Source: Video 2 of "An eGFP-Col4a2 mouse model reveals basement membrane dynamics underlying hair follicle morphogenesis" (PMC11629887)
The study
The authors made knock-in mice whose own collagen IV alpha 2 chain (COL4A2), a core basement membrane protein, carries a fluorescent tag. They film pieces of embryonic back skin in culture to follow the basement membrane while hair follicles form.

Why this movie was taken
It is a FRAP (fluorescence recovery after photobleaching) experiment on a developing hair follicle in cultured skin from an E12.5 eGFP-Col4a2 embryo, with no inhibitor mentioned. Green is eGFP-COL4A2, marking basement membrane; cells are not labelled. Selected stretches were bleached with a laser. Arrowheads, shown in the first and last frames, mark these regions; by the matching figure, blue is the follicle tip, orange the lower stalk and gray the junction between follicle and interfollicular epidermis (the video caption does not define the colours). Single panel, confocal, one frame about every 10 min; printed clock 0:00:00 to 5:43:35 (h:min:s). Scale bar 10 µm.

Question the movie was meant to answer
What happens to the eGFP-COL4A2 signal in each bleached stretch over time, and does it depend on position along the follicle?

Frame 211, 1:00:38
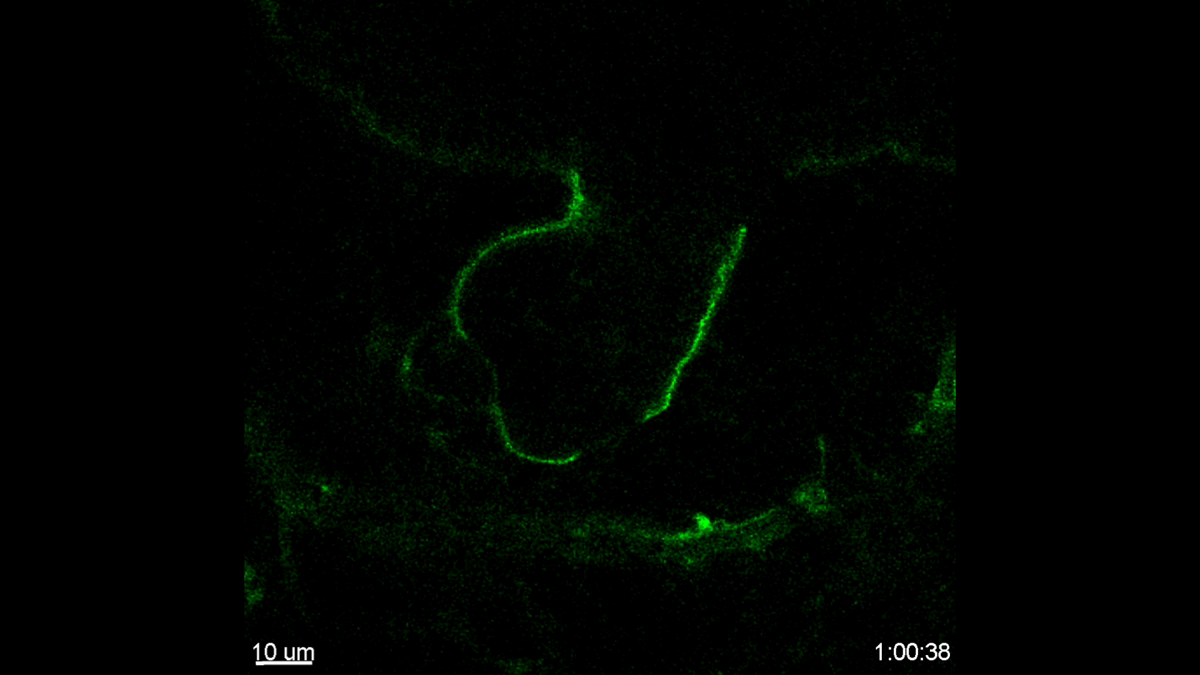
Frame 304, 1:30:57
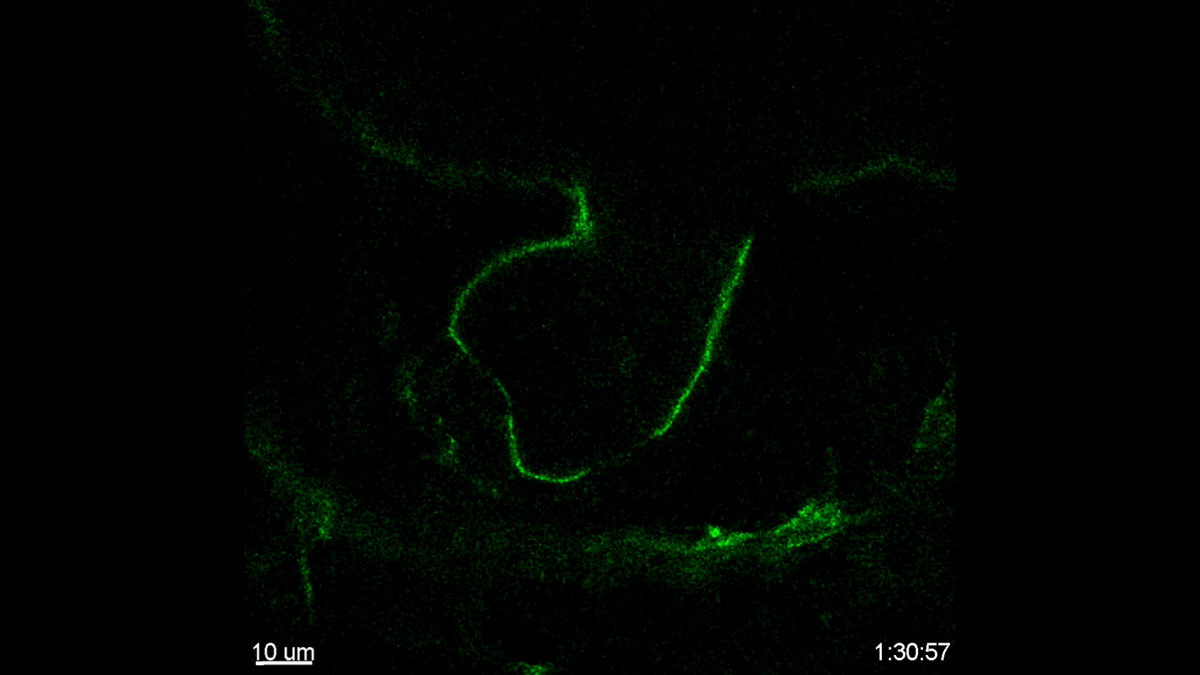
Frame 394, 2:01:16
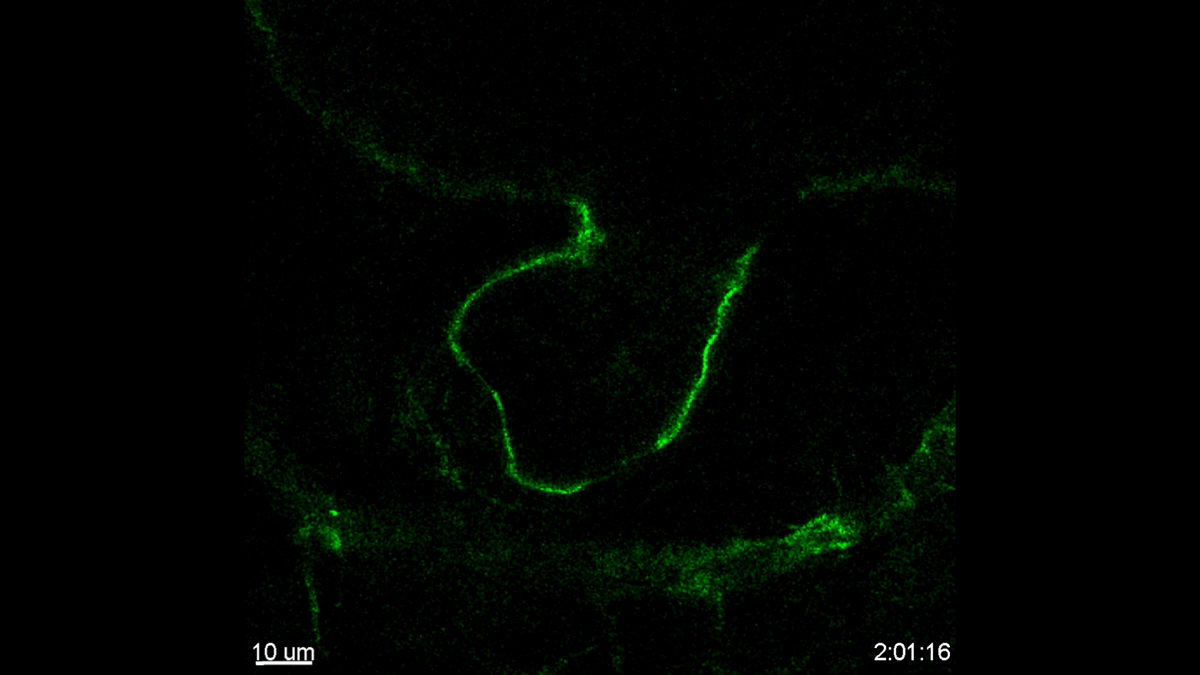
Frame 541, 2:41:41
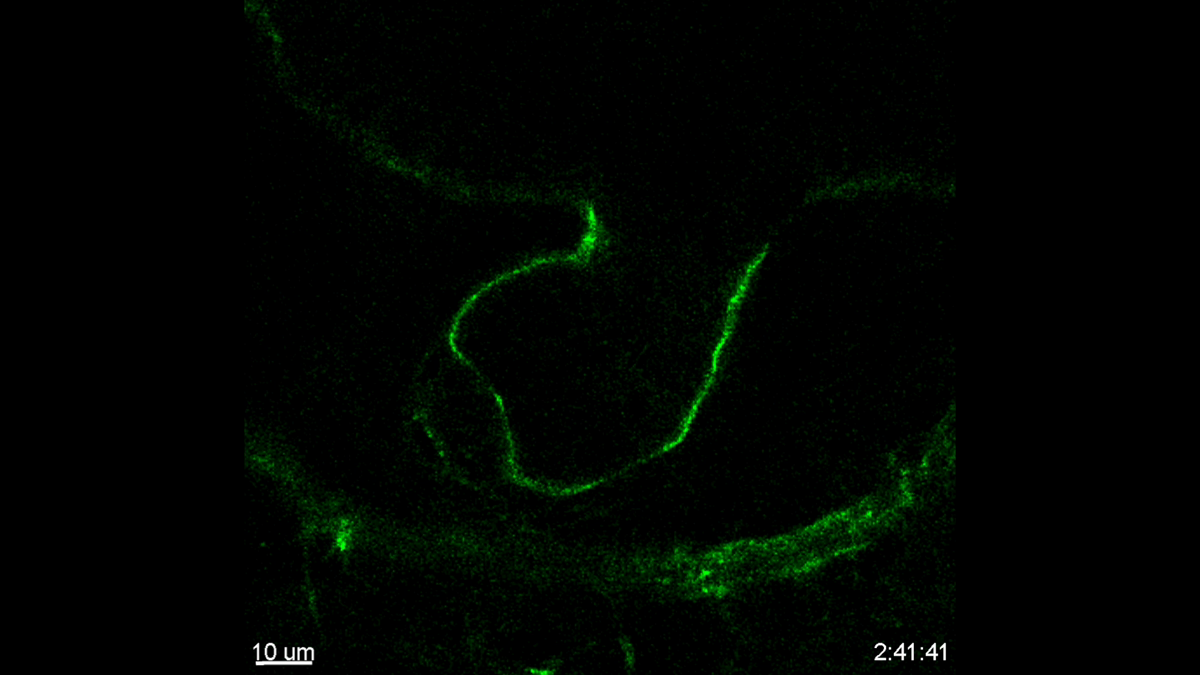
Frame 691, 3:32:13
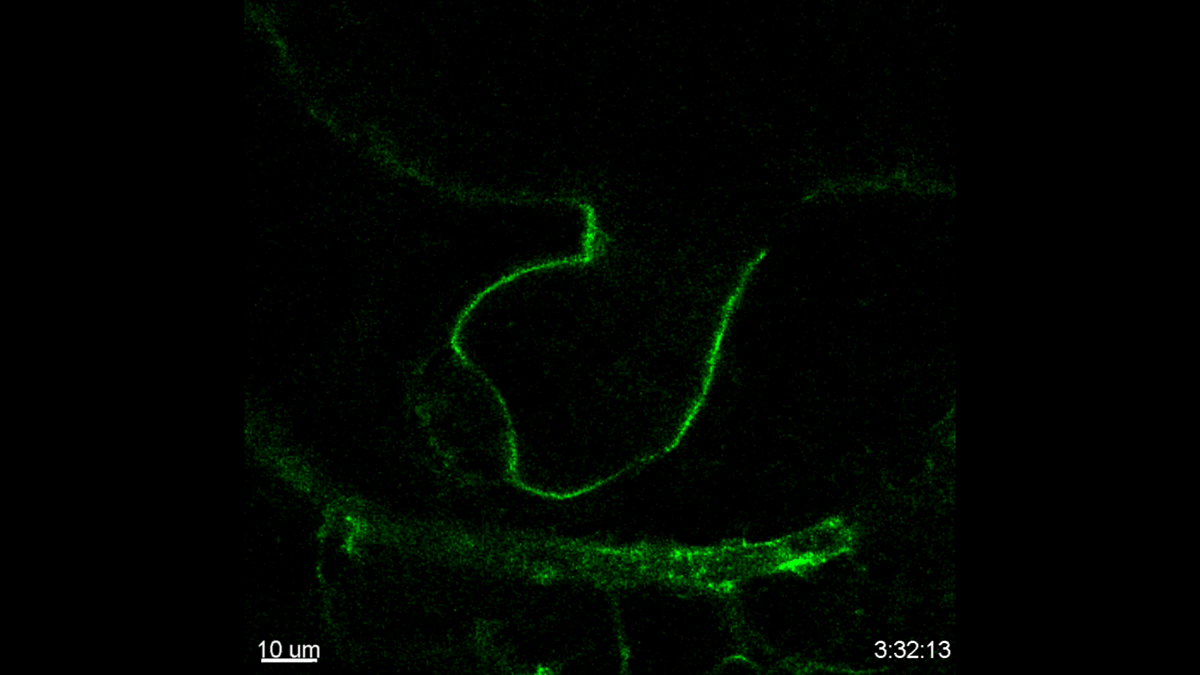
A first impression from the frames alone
The tip refills unevenly: one half becomes bright within about 10–20 minutes while the other half lags. At 1:30 a thin line crosses the tip gap, with a short break beside its lower flank. By 1:41–1:51 the half nearer the bud's lowest point looks almost like neighbouring unbleached membrane. The half nearer the bulge stays thin until after about 2:41. A short bright node, brighter than the membrane on either side, sits at the transition from about 2:01 to 2:51. Slow uniform incorporation would not predict such a step. Possible causes are a local burst of secretion, older fluorescent matrix pulled or compacted into the stretch, or a change in sheet tilt. The second would weaken the simple reading that tip recovery is all new collagen IV.

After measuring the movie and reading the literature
A bright patch appears inside the bleached membrane
In one filmed follicle the bleached tip of its collagen IV membrane did not refill evenly: a patch about 3 micrometres wide reached full brightness within about two hours and then lost its contrast; a change in which strip of membrane was imaged is the leading but untested cause, and local collagen deposition is not excluded.

The cause of this finding cannot be tested on the public file, which holds one optical plane, and one test of my preferred explanation came out negative. What is seen is firmer than why.

Collagen IV at the tip of a growing hair follicle, facing the dermal condensate, is reported to renew fast. The source paper states that fluorescence returned evenly and not from the edges. The first reader saw one half of the bleached tip refill before the other.

SEEN, in 1 of 1 uninhibited movies. Along the straightened contour, recovery is uneven, but not by halves. In a gap of about 14 µm, one patch about 3 µm wide rises from 0.26 of the unbleached level at 1:10 to 0.80 at 1:41 and 1.17 at 2:31, with dim membrane on both sides. It stands out in 14 of 15 time points from 1:30 to 3:52 and in 1 of 10 afterwards. The 'bright half' and the 'node' are one object. Unbleached membrane elsewhere has focal excesses as large. No patch is seen in the orange stretch or the inhibitor-treated tip, nor by eye in stills of a second control follicle.

NOT SHOWN: the cause. Inflow or compaction is unlikely, since dim membrane separates the patch from both edges while it forms; at 3 of 16 time points the gap did measure shorter. Tilt alone fits the narrow line but not a 7-fold rise in integrated signal. I lean, at about 45%, towards a change in the membrane strip sampled. The rise coincides with 5 µm of bud movement and lower vessel-window correlation, and windowed drift and gain correlate (r=0.87, p=0.03). But this is a single episode. Frame by frame, drift does not predict patch contrast (rho 0.19, p=0.29), the largest moves changed it little, the patch kept rising after drift stopped, and later drift produced no lasting patch. Local deposition, about 30%, fits these last facts better; Col4a2 mRNA is dense in the dermal papilla. Its later fade is awkward for a stable matrix, yet the fade is noisy, with a rebound at 4:53.

Practical meaning, for this follicle only: at 3:01-3:52 the tip outside the patch is 0.40-0.53 of the reference and the bleached lower stalk 0.39-0.60, so the tip's lead then rests largely on the patch. I used unbleached membrane as a shared reference, not the paper's pre-bleach, three-plane normalisation. It does not overturn the six-follicle comparison.

The paper does not mention the patch in the text and figures that I viewed; eight searches found no match. The best next step is the raw z-stacks.

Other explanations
A. Local incorporation or secretion (about 30%). For: fixed position, dips on both sides, narrow line, continued rise without drift; Col4a2 mRNA is densest in the dermal papilla (Fig. S6), though that does not predict a 3 µm focus. Against: it reaches about the unbleached level and then falls to 0.66 by 4:02-4:32 in a matrix described as barely diffusible. The fall is not clean: single values rebound (1.29 at 4:53), so disappearance is not firm evidence.
B. Sheet tilt alone (about 10%). For: line narrow (2.3-3.1 px against 3.3-4.4 on the bulge side); patch brightness correlates with narrowness (rho -0.57, p=0.002). Against: integrated signal rose about 7-fold, and integral is unrelated to width in unbleached membrane (r=-0.04).
C. Old matrix pulled or compacted in (about 7%). For: the half-level gap measured 11-12 µm at 3 of 16 time points (2:41, 2:51, 3:52). Against: 11-14 µm in all, about 14 µm while the patch formed, with dim membrane on both sides.
D. Touching cell or strand, or natural patchiness of the membrane (about 8%). Fig. S3A finds the tip continuous in 9 of 13 follicles and S3B shows pores. Against: the pre-bleach tip of this follicle looks continuous.
E. Noise: excluded by 14 of 15 consecutive time points.

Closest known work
PMC11629887 (source, opened in part): same experiment and movie; reports even, non-edge recovery as region means. What remains new is only a profile along the stretch in one follicle, showing a transient internal patch. PMC10557719 (opened at passages): mTurq2-Col4a1 mouse skin; FRAP of 1.5 µm spots in interfollicular membrane and follicle rim, mobile fraction below 15%; bright puncta in migrating dermal cells and a collagen IV basket around the dermal condensate; the passages read include no FRAP of the condensate-facing tip and no patches. PMC7332994 (opened at passages): fast collagen IV turnover in fly embryos (half-life about 4-12 h); no profile along one membrane in the passages read. PMC5714436 and PMC10390342 (abstracts only): moving sources or graded collagen IV in flies. Eight searches gave no title or opening describing such a patch.

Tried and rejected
Tilt as sole cause (no integral-width relation; not fully excluded). Edge inflow (dim membrane on both sides). Saturation. Concavity as a read-out of the slice (rho 0.42). Frame-by-frame drift as predictor of patch contrast: negative. The first Video 4 trace short-cut across the dome in some frames and was replaced by a polar trace. Time point 0 was excluded because an arrowhead overlaps the gap. Withdrawn from the first draft: that Fig. 4B shows the same follicle, that the gap shows no shortening, and that the patch simply vanishes.

